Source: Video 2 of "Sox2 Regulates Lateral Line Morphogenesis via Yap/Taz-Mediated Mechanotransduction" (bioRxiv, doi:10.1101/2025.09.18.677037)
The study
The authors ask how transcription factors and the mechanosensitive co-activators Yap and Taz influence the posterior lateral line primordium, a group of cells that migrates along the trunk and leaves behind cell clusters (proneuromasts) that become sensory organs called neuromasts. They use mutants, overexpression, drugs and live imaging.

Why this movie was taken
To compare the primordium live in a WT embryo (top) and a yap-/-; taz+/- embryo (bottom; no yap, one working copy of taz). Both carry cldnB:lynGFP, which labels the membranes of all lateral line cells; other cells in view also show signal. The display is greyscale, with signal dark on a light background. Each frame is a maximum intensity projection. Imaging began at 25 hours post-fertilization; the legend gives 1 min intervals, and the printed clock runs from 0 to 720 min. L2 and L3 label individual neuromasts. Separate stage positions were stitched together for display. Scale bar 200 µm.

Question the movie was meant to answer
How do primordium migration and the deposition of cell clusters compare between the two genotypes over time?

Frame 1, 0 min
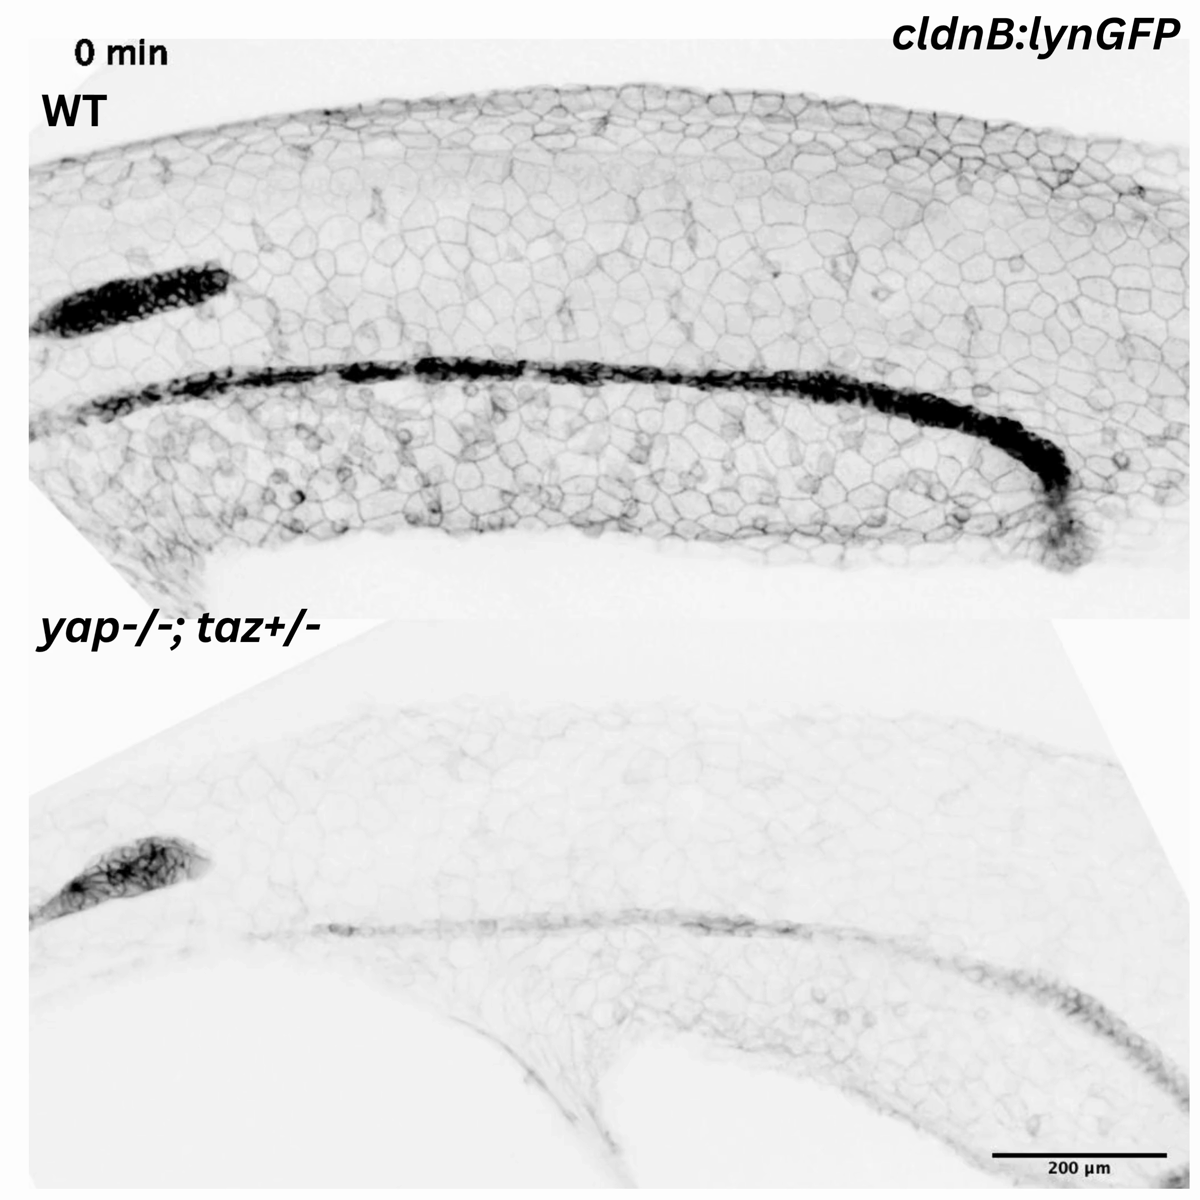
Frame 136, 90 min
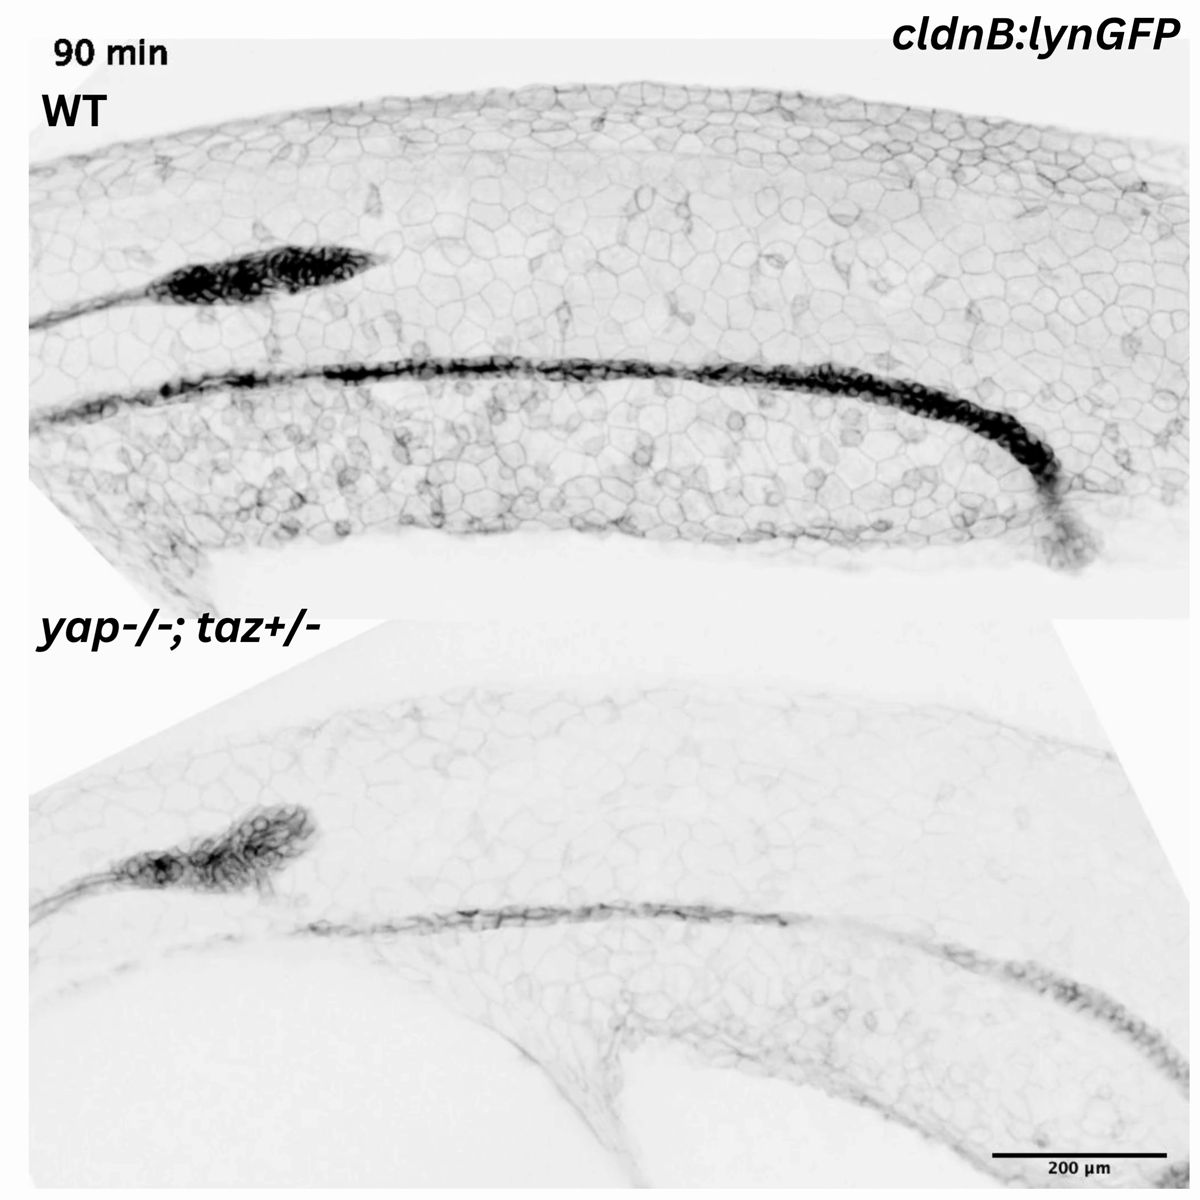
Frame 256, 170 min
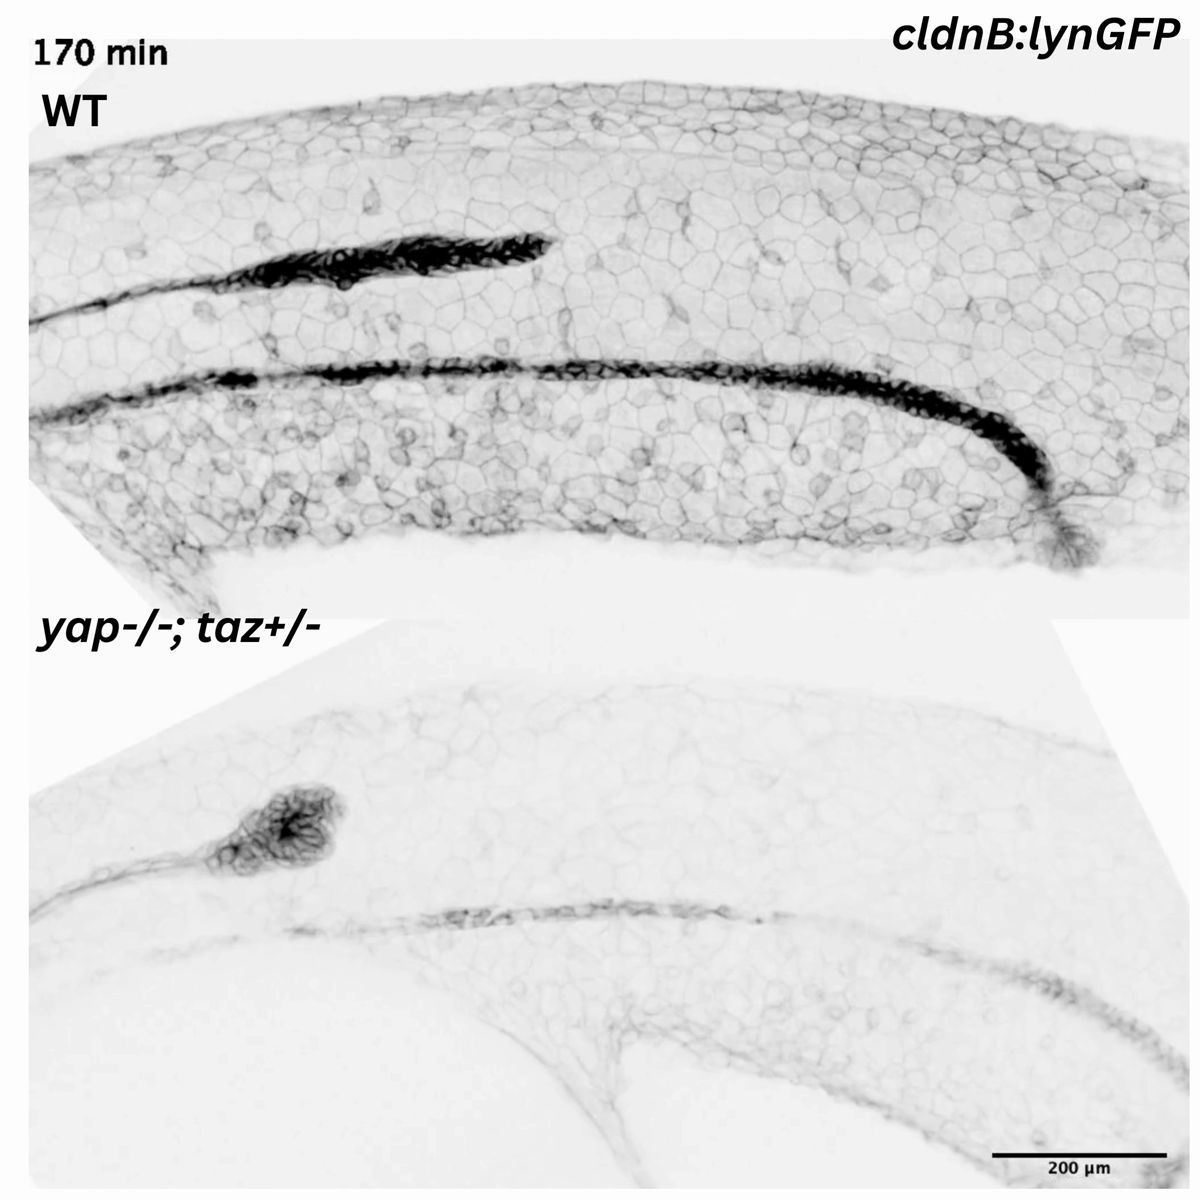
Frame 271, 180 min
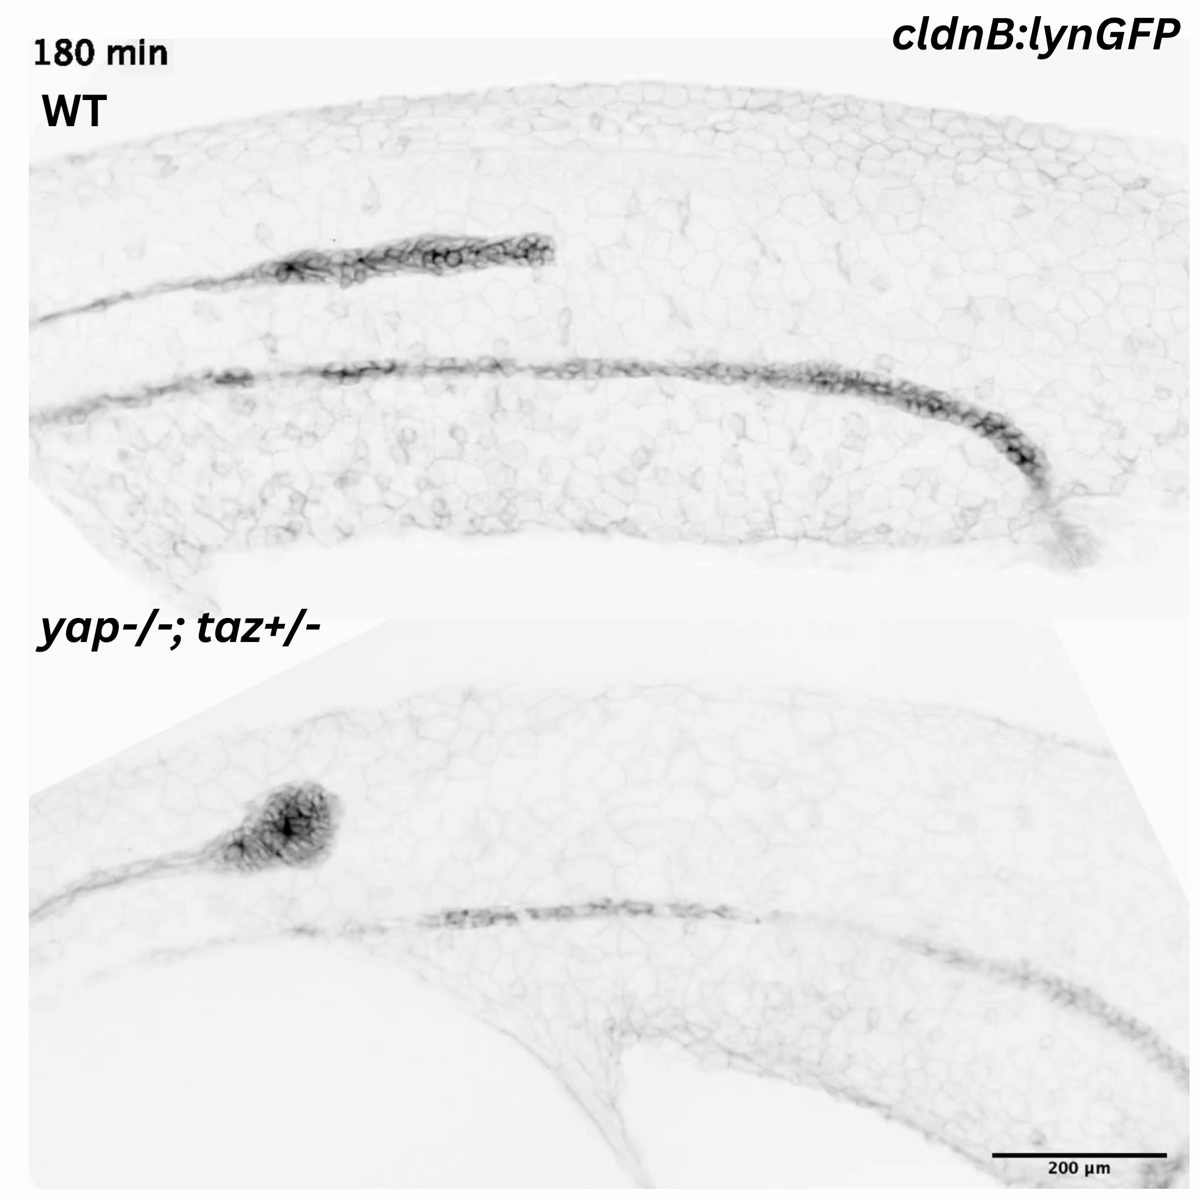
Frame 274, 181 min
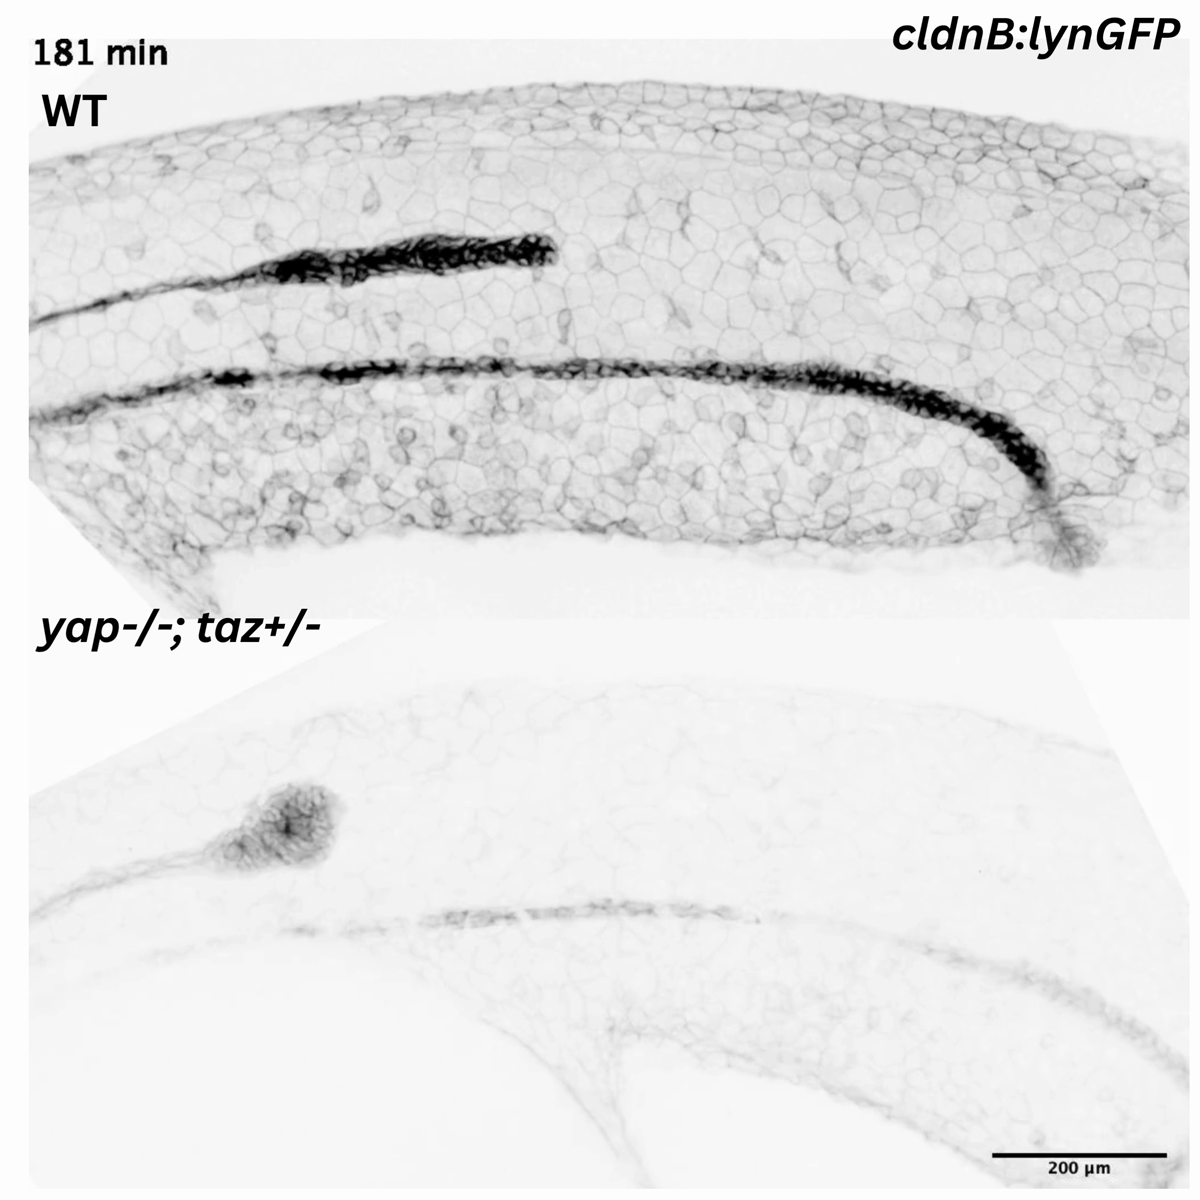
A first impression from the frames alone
By anatomical landmarks the mutant primordium was already well behind at the first frame; the lag measured in the view understates it. Frames: at 0 min both fronts sit at nearly the same place in the view, so the summary gives a starting lag of about 40 µm. The two views cover different body levels, though. The WT front is already near the start of the yolk extension, while the mutant front lies roughly 450 µm short of the notch where its extension begins. By the other landmark, WT has about 950 µm to go to the end of the extension and the mutant at least about 1,100 µm. The two landmarks disagree on size but agree on direction. Inference: much of the delay may predate the movie, through late onset of migration, slow early migration or general developmental delay, and the stall adds to it. The mutant extension also looks shorter and more deeply notched, so altered body proportions could explain part of the offset.

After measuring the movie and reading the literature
Mutant migrating cell group starts somewhat behind
In the one mutant fish filmed, the migrating cell group is already behind the normal one by body landmarks at the first frame although both sit at the same place in the picture, but the largest estimate of that gap is inflated by the mutant's different body shape, and whether the mutation causes the gap cannot be told from one pair.

The test that would settle this, ear-to-front distance or somite level in siblings at 22-25 hpf, cannot be run here: neither ear nor somites are visible. What follows describes one mutant embryo.

The lateral line primordium migrates from behind the ear to the tail, so progress should be read from the body, not from the picture frame. At the first frame the two fronts are 28 µm apart in the view, but the views show different body levels. The WT front is 31 µm past the notch where the yolk extension begins; the mutant front is 456 µm short of it. From the anus, WT has 968 µm left and the mutant at least 1,157 µm, or a gap of about 150-160 µm without the path model. The reader's numbers are right. The mutant is behind both WT embryos available (2 of 2) by both landmarks.

The size is less certain. The mutant extension is at least 679 µm at the start and 625 µm after 12 h, against about 1 mm in WT, and its trunk is thinner. A short delay would not leave it at 63% of the WT starting length after 12 h. The paper's 3 dpf mutant example is short, the 30 hpf one only slightly, and Kimelman 2017 reports posterior-body defects in this genotype. The notch gap, worth 5.4 h, is therefore inflated by shape; the anus gap, about 2 h, is the better estimate. Landmark error does not remove it (5-95%: 134-244 µm), but a 16% scale mismatch between panels would; skin-cell size argues against one that large without excluding it.

The cause is untested. WT siblings at 30 hpf spread from about 540 to 970 µm (n = 13), and the sox2-/- embryo in Video 1 also starts 166 µm behind its WT by the notch (33 µm or more by the anus), although the paper finds no migration change in sox2 mutants. Sibling variation is thus as good an explanation as genotype. By the anus the starting lag is 46% of the final gap but 33% of its peak, reached at the end of the 110-310 min stall; that stall is the largest delay actually seen.

I found no mention of the starting offset in the paper, which measures ear-to-tip distance only in sox2 mutants. A side lead: the cluster labelled L2 sits where L1 sits in one fixed mutant, but another fixed mutant has its L2 far forward, and L1 may be outside the view.

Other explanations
Probabilities as contributors; they overlap.
1. Ordinary variation between embryos (0.45). For: Fig. 2E WT spread; sox2-/- offset in Video 1. Against: nothing decisive with one pair.
2. Body shape, mounting or panel scale alone, no real lag (0.25). For: notch varies by over 200 µm between two WTs; anus gap falls to zero with a 16% scale error. Against: skin-cell ratio 0.93-1.07; a shorter body should reduce the distance to the anus, but it is larger.
3. General developmental delay (0.25). For: trunk more curved; Loh 2014, delayed development in yap1 morphants. Against: proportions do not catch up in 12 h. Kimelman 2017 saw no difference before the 15-16 somite stage, which concerns earlier stages. No stage marker in view.
4. Late onset or slow early migration from low Yap/Taz (0.25). For: slightly slower in the first 100 min; fewer primordium cells at 30 hpf (Fig. 4A). Against: the 24-somite double mutant already has its primordium beyond the ear (one embryo each).
5. An earlier stall before the movie, like that at 110-310 min (0.2): untested.
Absolute µm in the paper are also uncertain: the Fig. 2E example read against its own scale bar exceeds the plotted range (by eye); hours and ratios within a panel are not affected.

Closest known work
Nearest: PMC5773182 (Kimelman 2017; passages opened): all 15 genotyped embryos of a mildly affected class were yap1-/-;wwtr1+/-, with milder posterior-body defects at 72 hpf. Same genotype and body change; no lateral line in the passages read, and not 25 hpf. Left as new: only the 25 hpf offset and the short extension in one filmed embryo.
PMC3944368 (Loh 2014; passages opened): yap1 morphants have delayed development, defective axis elongation, smaller primordium, fewer neuromasts; stage was adjusted and migration called 'relatively normal'. Morpholino, yap1 only.
PMC4596637 (Agarwala 2015; passages opened): smaller yap1 mutant primordia; slowed migration shown for amotl2a loss.
PMC5812253 (Wang 2018; passages opened): Yap1 knockdown phenocopies lpar2b loss (fewer neuromasts, small primordium); lpar2b morphants had no major migration defect.
PMC6033906 (Astone 2018; passages opened): same genotype recognised by notochord or tail phenotype; no lateral line passage returned.

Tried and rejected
Notch as a measure of lag size: rejected; it varies by over 200 µm between two WTs. Delay of a few hours as the sole reason for the short extension: rejected by the 12 h comparison. Scale mismatch: not fully excluded; skin-cell ratio 0.93-1.07, while about 16% enlargement would cancel the anus gap. Somite counting: boundaries not visible in the mutant. Looking for L1 at the left edge: the view ends at the primordium tail.

